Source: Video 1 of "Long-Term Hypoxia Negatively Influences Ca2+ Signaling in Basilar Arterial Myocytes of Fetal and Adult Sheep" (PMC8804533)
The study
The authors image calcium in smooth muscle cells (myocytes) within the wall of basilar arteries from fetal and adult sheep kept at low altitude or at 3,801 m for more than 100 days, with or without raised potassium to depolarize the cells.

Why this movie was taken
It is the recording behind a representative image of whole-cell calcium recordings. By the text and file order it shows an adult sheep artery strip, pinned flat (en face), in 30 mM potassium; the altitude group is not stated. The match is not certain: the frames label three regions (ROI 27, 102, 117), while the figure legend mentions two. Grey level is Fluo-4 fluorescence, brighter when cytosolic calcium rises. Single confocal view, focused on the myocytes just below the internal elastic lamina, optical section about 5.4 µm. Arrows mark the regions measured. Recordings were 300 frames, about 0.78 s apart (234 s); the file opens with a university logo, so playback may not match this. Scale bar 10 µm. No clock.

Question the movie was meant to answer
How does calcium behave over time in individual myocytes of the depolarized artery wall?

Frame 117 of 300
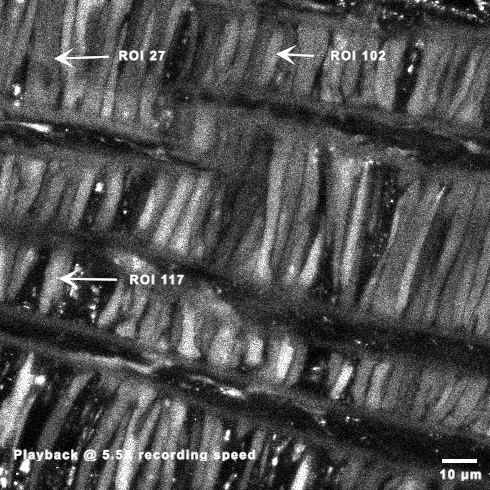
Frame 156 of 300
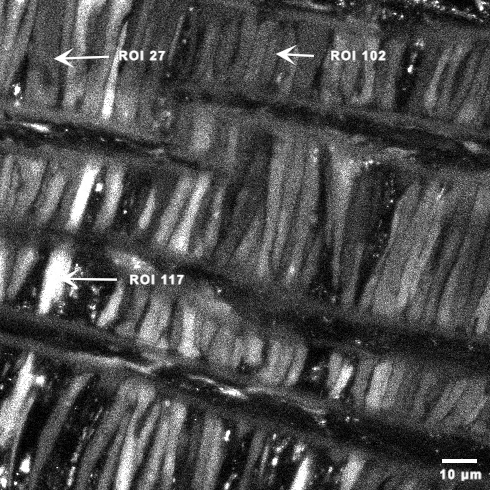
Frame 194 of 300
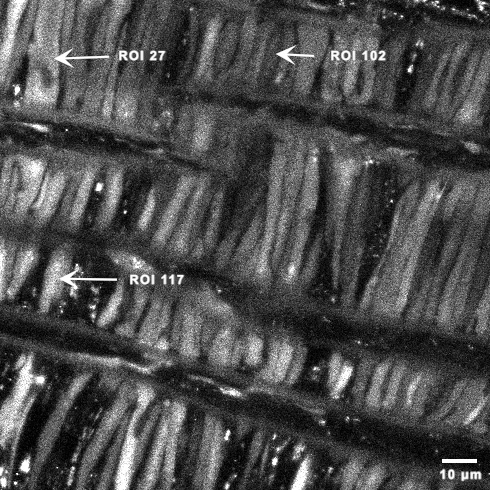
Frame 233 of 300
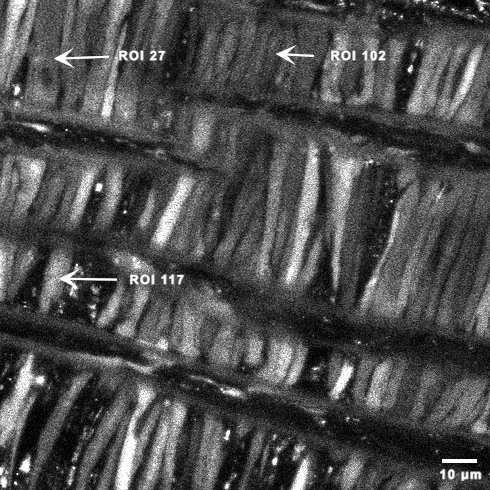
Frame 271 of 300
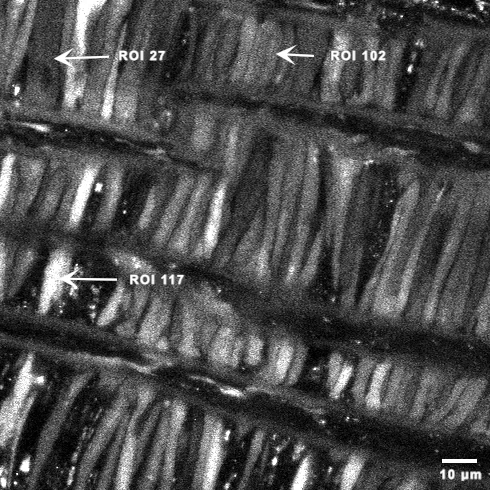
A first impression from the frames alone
A column across two folds fires in the same order twice, possibly as a slow lengthwise calcium wave. Seen: the slender ROI 27-band cell brightens first (about 120), the speck-side cell next (about 129-146) and ROI 117 last (saturated by 154). They also fade in that order (about 171-180, 180, then 188 or later). The order repeats: about 231, 240, then 257-265. ROI 117 is still high at 300 after the first has dimmed. Rough estimate: about 50 µm in about 14-16 s on the 5.5x scale, so only a few µm/s. Inference: these may be optical slices of one long myocyte, or cells coupled end to end, carrying slow regenerative store release. The notes treated the bands separately and looked mostly for sideways spread. If this holds, 'almost together along the visible cell' may reflect how little of each cell is visible, and neighbouring ROIs need not be independent. The alignment is extrapolated across folds, and two ordered passes could be chance among many cells.

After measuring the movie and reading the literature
Calcium signals often match across artery wall folds
In one folded artery strip, muscle-cell segments lined up across a fold brightened together in 16 of 24 tested pairs, possibly because a fold hides the middle of one long cell, and in one column the lowest segment fired late both times it was seen.

The key tests are missing: nothing here shows whether cells continue through the folds, no blockers were used, and A and B cannot be followed into the second half of the recording. What follows is timing and alignment only.

The reader noticed three muscle-cell profiles in a line, separated by folds: A, B and C (ROI 117). After removing duplicate frames, half-rise times were 29.0, 32.1 and 37.4 s, then 83.8, 84.5 and 100.4 s. C is last in 2 of 2 passes. A clearly leads B in only 1 of 2; the other lead is under one image. C also has an early shoulder in the first pass that begins near B's rise. Timing is secure because ROI 117's interval of about 70 s matches Fig. 1B.

Is the column coincidence? A-B-C is the only one of 528 triples with both links at 0.85 or above and positive lag, but that cut was post hoc and only two passes exist. Chance remains possible.

The broader pattern in this strip is firmer. Across four fold stretches, 16 of 24 near-collinear pairs correlate above 0.6 at zero lag, against about 6% of other pairs (7/7 at one fold, 3/8 at another); p=0.005 against shifted pairings. Eight pairs fail. In Video 2 only 1 of 4 eye-picked pairs correlates, so I do not extend the claim beyond this strip.

Source Fig. 6A, labelled basal, is this field flipped. Its coloured dots mark a collinear pair across a fold, and that pair correlates here at 0.92 with about 2 s lag. If the two recordings are separate, as the traces suggest by eye, the same pairing in two conditions fits one cell or two fixed partners. Unfolded fetal myocytes can be followed 50-65 um.

A steady slow wave fares worse. Lag along A or B is about 1 s over 14-18 um, while the B-to-C step takes 5 and then 16 s; at half-height B and C rise middle-first. One measurement leans the other way: a slow downward 75% rise inside B in the second pass, unreliable because 77% of B's pixels clip. C may be an end-linked cell, or part of the same cell with its own starting point.

The authors report that correlated neighbours lie mainly within cells, and slow end-to-end waves in arterial myocytes are known. What remains new is the count of fold-crossing pairs and a practical caution: in a ruffled strip, ROIs in different bands may not be different cells. The A-B-C order is a lead.

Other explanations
1. One steady wave along one long myocyte, about 10%. For: alignment; C last twice; in event 2 the 75% rise inside B runs 85.6 to 93.4 s downward, which is slow, but clipping makes it unreliable. By cross-correlation A and B lead at the top by about 1 s. Against: implied B-C speed is 4.7 then 1.6 um/s, while visible-profile lags in A and B imply about 11 um/s or more; A's event 2 half-rise is bottom-first (84.5 to 83.0 s); B and C rise middle-first at half-height.
2. A-B one cell and C a separate end-linked cell, about 25%. For: variable B-C delay; C not entered from B's side. Against: no marker or blocker; the authors argue that calcium does not pass between cells.
3. Chance or other causes among many slow oscillators, about 30% for this triple. For: two passes only; post hoc threshold; C has zero-lag r 0.65-0.69 with distant cells m190 and m215. Against: B is the best lagged match in the middle band for both A and C.
4. Lateral coupling: adjacent same-band zero-lag r runs from -0.54 to 0.89 without pattern; B's 0.89 with narrow neighbour m68 may be optical bleed, and A also matches m68 (0.85) and D (0.71). Not excluded locally.
5. Drift, splices, raster scan: excluded as causes of the order. Drift 0.1 px; raster delay along the column under about 0.4 s (inference).

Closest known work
Nearest: PMC8804533 (source, opened): same field, plots one cross-fold correlated pair. Left as new: a count across four fold stretches (16 of 24), the lags, and the A-B-C order. PMC11573761 (opened): same group, fetal sheep middle cerebral artery; correlated neighbours typically in the same cell; no fold analysis in passages read. PMC3567057 (opened): cites asynchronous waves along fibres of intact rat tail artery and 2-30 um/s for intact smooth muscle; its own depletion waves are in cultured cells. PMC10663617 (opened): slow asynchronous end-to-end waves in mouse mesenteric myocytes. PMC6169741 (opened): intercellular waves at about 2.6 mm/s, far faster. PMC10253939 (opened): the ROI program already known to place several ROIs in one cell; fold-split cells not discussed in passages read.

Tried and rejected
Steady slow wave: disfavoured by within-profile lags of about 1 s, with either sign across cells. Slowest continuous cell: 4.6 s along a 65 um path in Video 3, still faster than the B-C step. Drift and splices: only regular duplicates. 75% rise times set aside because of clipping. Automatic cell list missed B in the fold 1 listing; manual ROIs used afterwards. Not run: a systematic column search in Videos 2 and 3; a shuffled-trace null for the A-B-C triple; A and B in the second half of the recording (not in the movie or Fig. 1B).

